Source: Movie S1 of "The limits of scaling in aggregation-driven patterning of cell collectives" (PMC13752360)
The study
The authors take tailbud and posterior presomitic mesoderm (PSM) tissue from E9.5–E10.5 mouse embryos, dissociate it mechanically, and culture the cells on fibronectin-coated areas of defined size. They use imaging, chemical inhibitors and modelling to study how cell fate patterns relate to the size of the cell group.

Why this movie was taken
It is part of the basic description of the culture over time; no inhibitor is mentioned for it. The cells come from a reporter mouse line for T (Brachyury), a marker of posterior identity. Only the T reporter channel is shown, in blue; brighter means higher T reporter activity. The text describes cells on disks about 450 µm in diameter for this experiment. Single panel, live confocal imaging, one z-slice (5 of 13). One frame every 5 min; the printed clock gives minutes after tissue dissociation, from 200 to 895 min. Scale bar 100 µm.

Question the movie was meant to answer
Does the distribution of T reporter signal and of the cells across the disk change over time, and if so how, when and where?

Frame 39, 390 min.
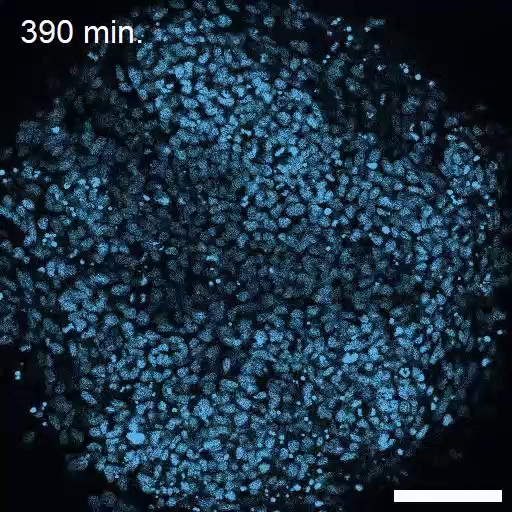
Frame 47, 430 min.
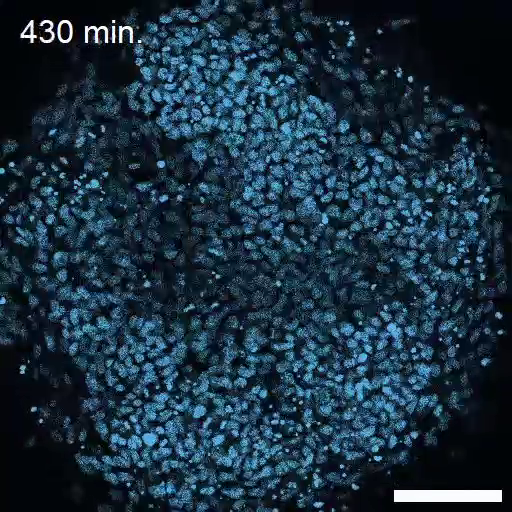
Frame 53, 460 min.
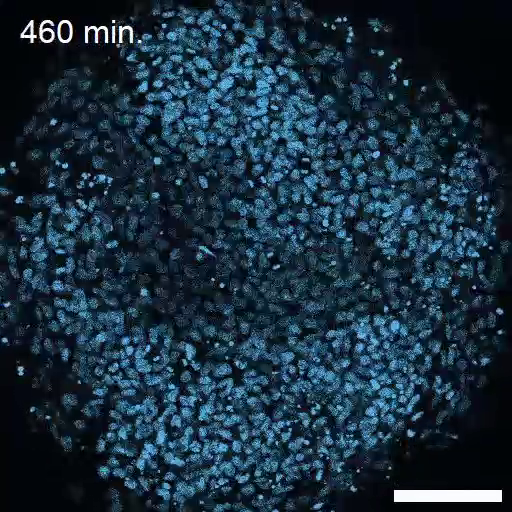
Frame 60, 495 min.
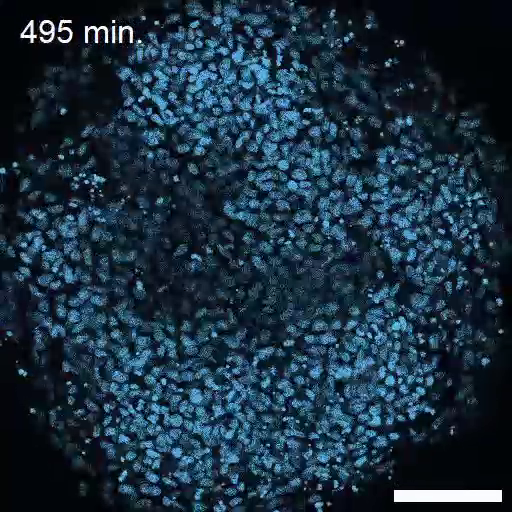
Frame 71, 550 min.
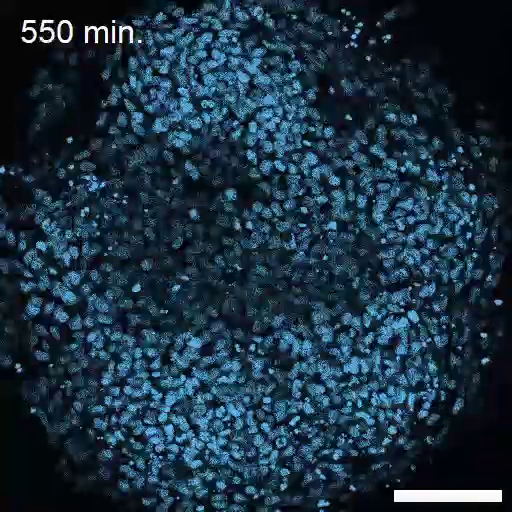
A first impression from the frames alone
In one disk, one high-T domain splits while two others fuse. At 340-390 min one oblique high-T band runs from the top toward the right. Its middle (the inward tongue) dims by about 575 min, leaving an upper lobe and a right-flank group, best separated around 750-765 min. Meanwhile the two lower patches join along the rim. After about 770 min the upper lobe and right flank are partly bridged again. Simple differential-adhesion coarsening mainly predicts merging. Splitting plus fusion suggests that T level is set locally, perhaps by position or a preferred domain size, and that patches are not fixed aggregates. The mechanism is inference.

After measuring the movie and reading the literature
A T-bright band splits, then rejoins
In one dish of mouse tail-end cells, a single band bright for the T reporter parted into two domains over about six hours and then joined again, so one of the mergers the authors mark is a reunion of two halves; why it parted is not known.

Mouse presomitic mesoderm cells scattered on a 450 µm disk regroup into domains bright for T, a marker of posterior identity. The source explains this by attraction among T-positive cells plus later WNT-dependent reinforcement, and treats large disks as multi-spot states that slowly merge.

Two limits first. The cause of the split could not be settled: only short cell tracks and one slice are available. The paper's figures and SI Appendix could not be opened.

What is seen, once, in one disk: the top lobe and right flank form one band at 320-360 min, with a neck 96% as bright as the weaker peak. The neck falls to 51% at 760 min and recovers to 67% by 840. This holds for three smoothings and a threshold adapted to each frame; drift, fading and saturation are too small to explain it. The lower 'fusion' is milder: those patches were connected in every sampled frame and a shallow gap filled.

The extended movie of the same disk shows the neck rising to 89% by 1190 min. The authors' merger arrow sits on this neck. They write of 'initially separate T+ spots', but Movie S6 begins at 650 min, after the band had parted. This is the useful point: 1 of the 2 mergers arrowed in that disk is a reunion. It does not undo the other one or the coarsening argument.

Other fields show domains both separating and merging: one pair each way in the second disk, and 5 split-type against 2 merge-type among 30 pairs in the large well, chosen in a way that favours splits. None was shown to complete the same split-and-rejoin.

Does T change locally? Cannot tell. Neck nuclei become fewer and dimmer, then recover. But individual neck cells did not dim more than brightness-matched cells elsewhere (37 of 58 dim, p = 0.16); late brightening was stronger than the control (17 of 26, p = 0.006), with possible tracking bias.

Does the split refute aggregation? No. My re-coding of the published model gives splits in 43 of 48 random starts under a loose criterion. Yet started from the observed image it kept this band whole in 12 of 12 runs and split it in only 1 of 36 wider runs. Attraction alone therefore suits the rejoining better than the splitting, with guessed density settings.

I favour aggregation plus local T change (about 50%, inference). The decisive test is tracking H2B-marked neck cells through the full z-stack from 350 to 1000 min.

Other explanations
1. Local T down and up in place is the main cause, aggregation minor: about 25%. For: seeded attraction-only runs do not split (1 of 36); late brightening. Against: dimming not above matched control (p = 0.16); nuclear count changes too; after 760 min tracklets brighten while the fixed-place signal is flat (+12.9% against -0.8% per h), which points to tracking bias or cell exchange.
2. Neck cells shift out of the imaged slice and back: about 20%. For: single slice, count falls. Against: nuclei stay visible and are themselves dimmer. Untested without the z-stack.
3. Drift, display, fading or threshold artefact: about 5%. Against: holds for 3 smoothings and a relative threshold; neighbouring regions change in the opposite sense.
4. A preferred domain size actively divides domains: untested and not favoured, since the lower mass stays undivided and the halves reunite.

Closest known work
Nearest: PMC13752360 (source, opened): same disk, aggregation and mergers reported, including this late rejoining as an arrow. Left as new: that this marked pair was one band earlier.
PMC4752819 (opened, keyword passages): ePSM foci, mean spacing 242 µm, cell sorting; those passages describe no splitting.
PMC10858835 (opened, keyword passages): 1D aggregation-diffusion theory; multi-peak states are long transients that merge or decay; no tissue split-and-rejoin.
PMC6176930 and PMC5702072 (search results only, not opened): Brachyury patterning under confinement and in gastruloids.

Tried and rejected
In-place dimming as evidence: unmatched tracklets gave -4.7% per h (interval -9.1 to -0.7, n=58), but the brightness-matched control removed it (p = 0.16). An earlier track set showed dimming in the lower patch too (-11.5% per h). Long tracks: 17 of 21,265 reach 60 frames. Particle model seeded from the observed field: 0 of 70 runs met the split criterion, but most started too noisy to qualify, so it is not counted either way. Random-start split counts use a loose criterion. My first hand-in gave a garbled S4 count; the figures here replace it. Literature searches found nothing closer.

